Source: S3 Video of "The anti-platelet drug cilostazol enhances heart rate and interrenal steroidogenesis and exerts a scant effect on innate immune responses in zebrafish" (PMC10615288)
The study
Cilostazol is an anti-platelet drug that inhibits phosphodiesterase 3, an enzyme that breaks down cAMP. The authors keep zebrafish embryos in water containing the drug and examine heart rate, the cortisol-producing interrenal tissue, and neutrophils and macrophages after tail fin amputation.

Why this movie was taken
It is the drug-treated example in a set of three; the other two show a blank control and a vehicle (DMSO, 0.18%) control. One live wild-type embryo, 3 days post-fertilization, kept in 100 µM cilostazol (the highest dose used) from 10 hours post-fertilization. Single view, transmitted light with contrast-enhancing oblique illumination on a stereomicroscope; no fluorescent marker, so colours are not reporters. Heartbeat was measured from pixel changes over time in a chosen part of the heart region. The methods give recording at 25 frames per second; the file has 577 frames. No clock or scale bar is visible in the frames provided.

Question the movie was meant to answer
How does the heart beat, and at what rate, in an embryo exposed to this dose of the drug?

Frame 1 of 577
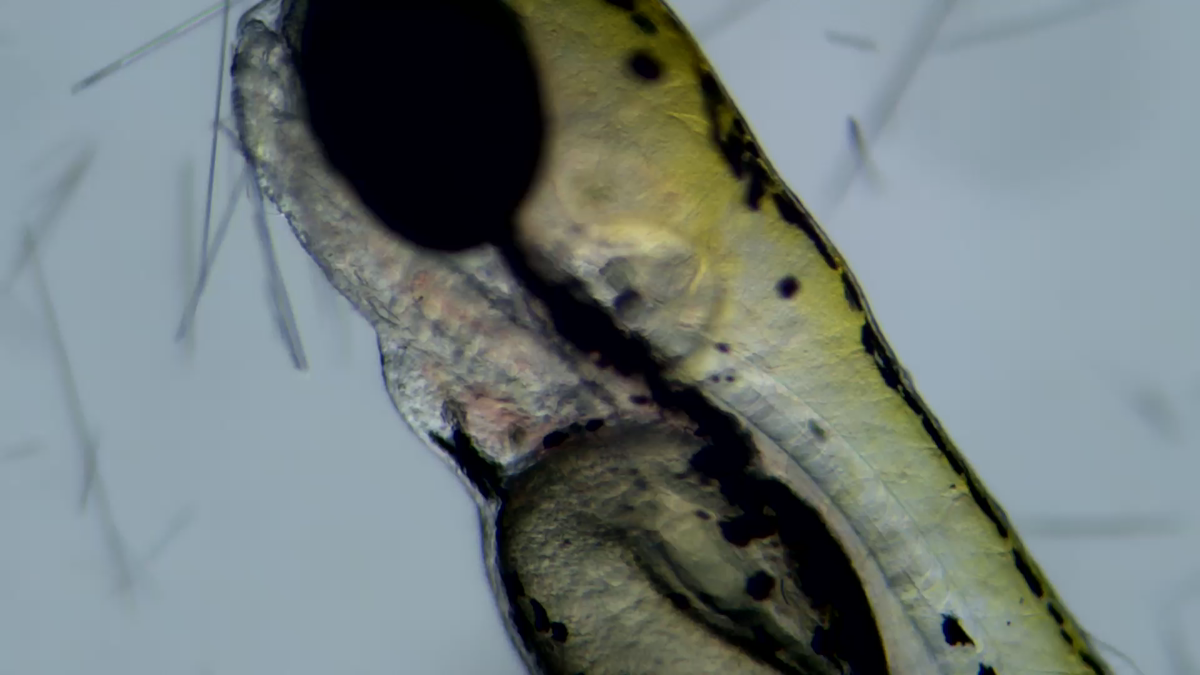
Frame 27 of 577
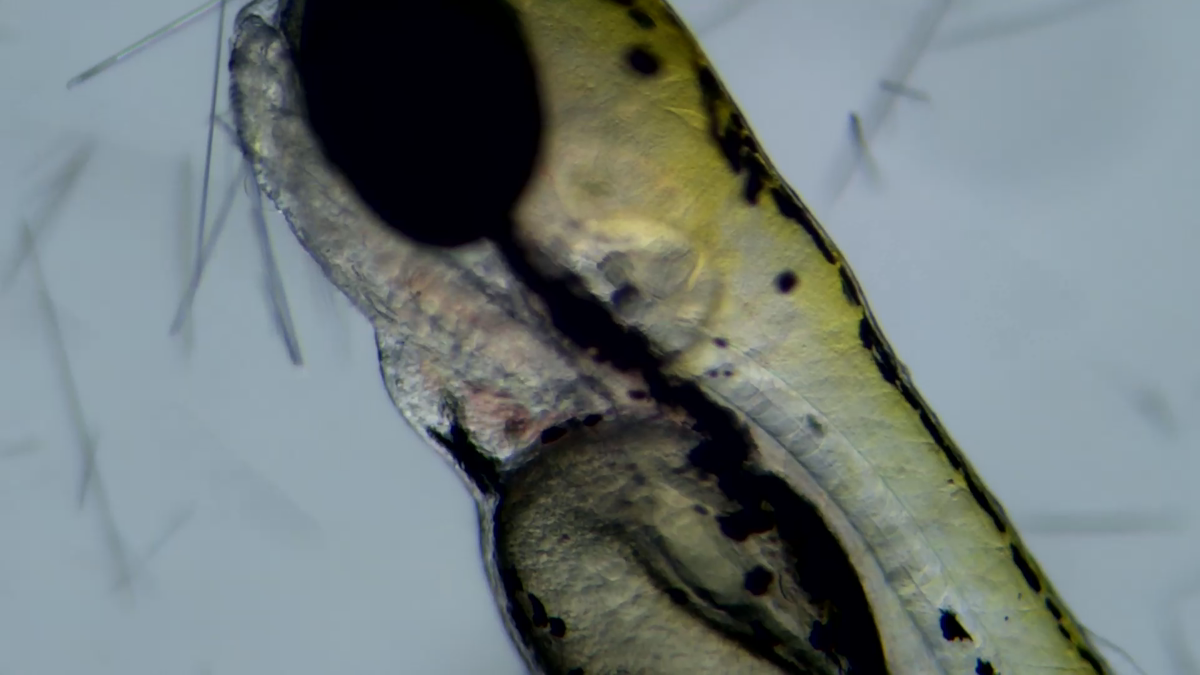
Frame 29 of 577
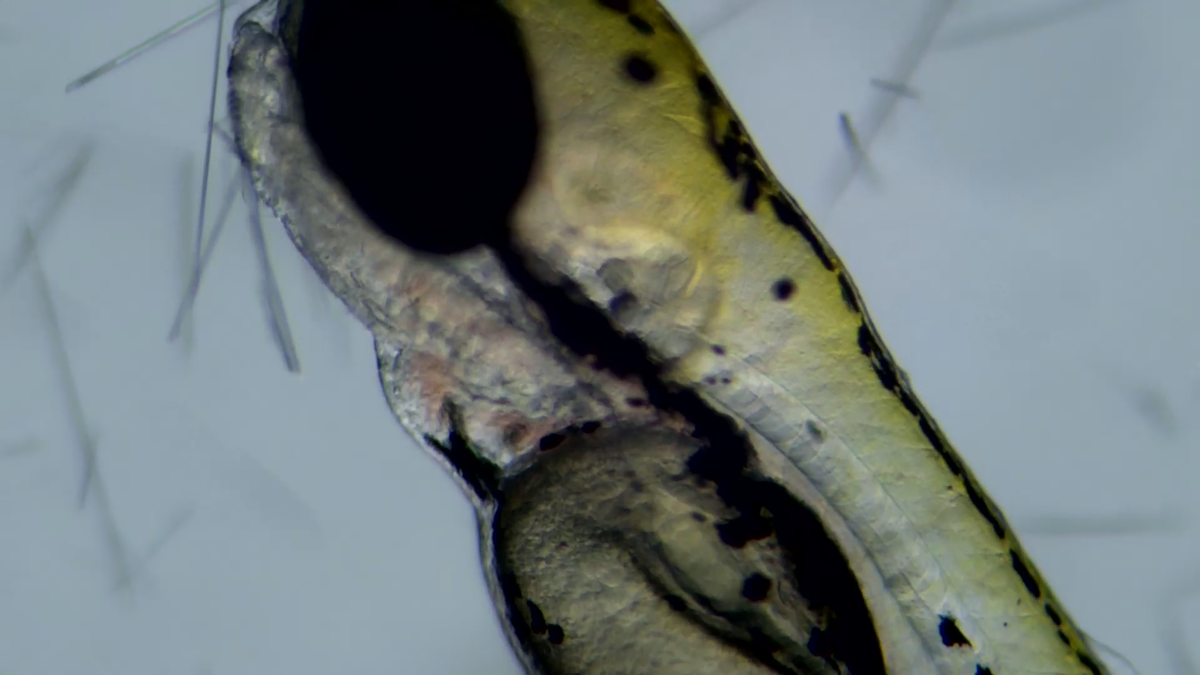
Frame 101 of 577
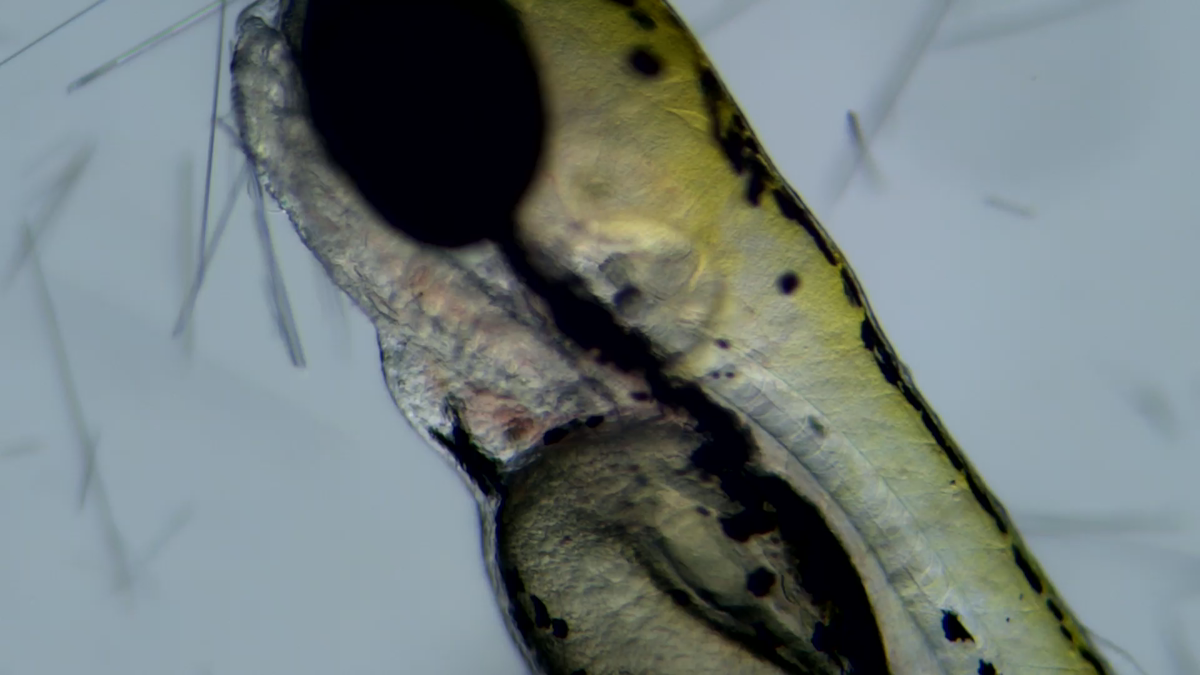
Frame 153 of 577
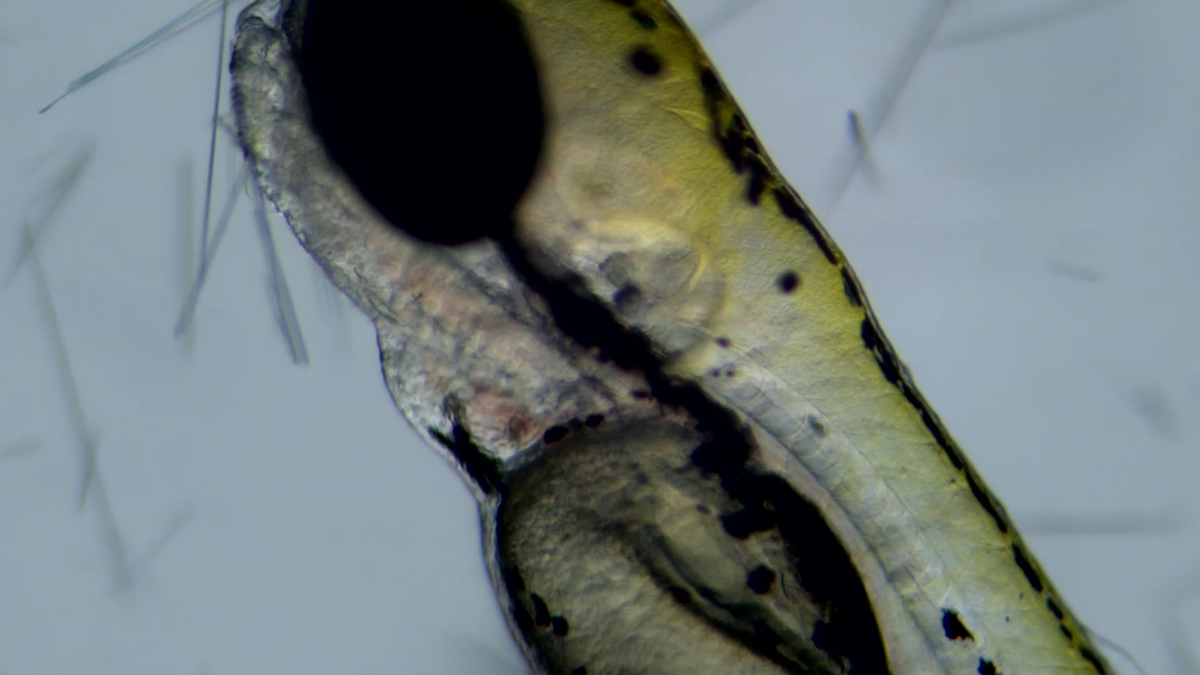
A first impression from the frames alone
The implied rate is extraordinary and the time base is contradictory. Earlier notes put the beat at about 5.7 per second if the file runs in real time at 25 frames per second, well above the usual two to three for this age. The background says only about half the frames are distinct, yet frames 317, 318 and 319 were read as three different heart phases. The drop of every sixth frame noted earlier would fit a 30-to-25 frame conversion, which would preserve real time; a twofold playback error would instead give about 2.9 per second here and place the controls below the usual range. Inference: the drug could be lifting a slow heart to normal or pushing a normal heart toward its ceiling, and these are different biological conclusions.

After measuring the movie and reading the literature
Fast fish heartbeat is real; frame contradiction is not
At the movie's stated speed the heart of this one drug-treated fish embryo beats about 343 times a minute, as the paper already reports for its group, and the apparent contradiction in the movie's clock comes from one frame in six being left out, in the controls too, which by itself does not change the average rate.

Absolute time cannot be tested from these files: they carry no visible clock, and I found no recording temperature. What can be tested is the rate per frame, the frame spacing and the comparison with controls.

In the single cilostazol embryo filmed, the heart region oscillates at 5.71 cycles per second at the nominal 25 frames per second, or 343 beats per minute. All 13 windows between frames 31 and 480 agree within 341-345, and the stretch after the late twitch gives 345. The first 40 frames, when the embryo drifts, do not give a usable rate. The one blank and one vehicle embryo beat at 207 and 247.

The claim that half the frames are copies fails: 0 duplicates in 1,390 adjacent pairs from three movies, with heart changes at least ten times those of typical still tissue. Frames 317-319 are indeed different heart phases.

The suspected loss of every sixth frame is right in 3 of 3 movies. Used as a ruler, the heartbeat shows four short frame spacings and one of double length, at the same place in 10 of 10 stretches. Simulated dropping reproduces the result, including the less perfect values in the treated movie, and simulated even sampling does not. The pattern was not recovered in the first 40 or last 87 frames of the treated movie, which are short and contain movement.

My inference is a 30-to-25 frame conversion, which keeps duration and therefore average rate. Outside support comes from the controls: published rates are near 210 per minute at this stage (PMC7005164) and 244 in 7-day larvae (PMC10969970), while halving would give 104 and 123. One comparison disagrees: the paper's 31-hour embryos are slower than published ones at 28 C. That may mean cooler water or some clock error, though halving would worsen it. I put 88% on the rate being right within about a tenth.

The first reader's two biological alternatives are therefore unequal. A slow heart raised to normal is unlikely; a normal heart driven fast fits. The cause is not tested by the movies; the paper supports it with ten embryos per dose group.

The paper already states more than 300 beats per minute, and Figure 1 shows about 325 beside 214 and 238. What is left as new is an unreported file quirk that blurs beat-to-beat timing but leaves averages intact. Whether 343 approaches a physiological ceiling is an untested thought from one embryo.

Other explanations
1. Twofold playback error through duplicated frames (true rate about 171/min). Seen against it: 0 duplicates. Inferred against it: controls would be 104 and 123/min, about half the published rates. A 15-fps camera labelled 30 would give no duplicates and is opposed only by the control rates. Likelihood 0.02.
2. A smaller common clock error above 10%, from a camera not delivering its labelled rate. Pixels cannot exclude it; the 31-hpf mismatch leaves room for it. Likelihood 0.10.
3. Aliasing or counting twice per beat. Half-rate power 0.004 or less in 3 of 3 movies. The 19.3 Hz alias collapses to 0.057 with the true sampling instants, while 24.3 Hz stays mathematically possible but is not a credible heart rate. Likelihood below 0.01.
4. Warm water rather than drug explains the treated embryo. Not testable: recording temperature not found. Dose-ordered groups of 10 in Fig 1 oppose it. Likelihood 0.05.

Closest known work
PMC10615288 (source, opened): nearest. Same drug, dose, age and fast rate as a group mean. Left as new: only the undocumented removal of one frame in six from S1-S3, a file property, not biology. 
PMC7005164 (opened): untreated embryos near 210/min at 28 C, 72 hpf; maximum 325/min at 35 C, in a temperature series whose main panel is 31-33 hpf. Same: S1 rate. Differs: heat, no drug, younger embryos. 
PMC10969970 (opened): 7-dpf wild-type 244/min at 28 C under tricaine, 262/min with isoproterenol. Same: control level. Differs: older, small rise, other drug; the isoproterenol table is labelled as moderate-phenotype animals, so it is a weak comparison. 
PMC8533103 (opened): the ImageJ/OpenCV rate method the authors cite, filmed at 200 fps; no cilostazol in the passages read. 
Search for cilostazol in zebrafish hearts returned only the source.

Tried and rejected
Duplicate search: none. Timing modulo 4, 6 and 12: nothing comparable to modulo 5. Background brightness as a mains-flicker clock: only slow drift and lines near 1.25 Hz that match 20-frame compression keyframes in S1. First 40 frames of main: wrong peak (204/min) and no clean pattern; last 87 frames: correct rate but pattern not recovered. Even with the gap restored, 26% of main variance stays unexplained, more than in controls (11-12%). Whole-frame peak counting gives 349 +/- 46/min against 343.5 from the mean interval: average bias under 2%, but a spread produced at least partly by coarse, uneven sampling, so these files cannot support beat-to-beat variability claims. Two scripts failed and were rerun.

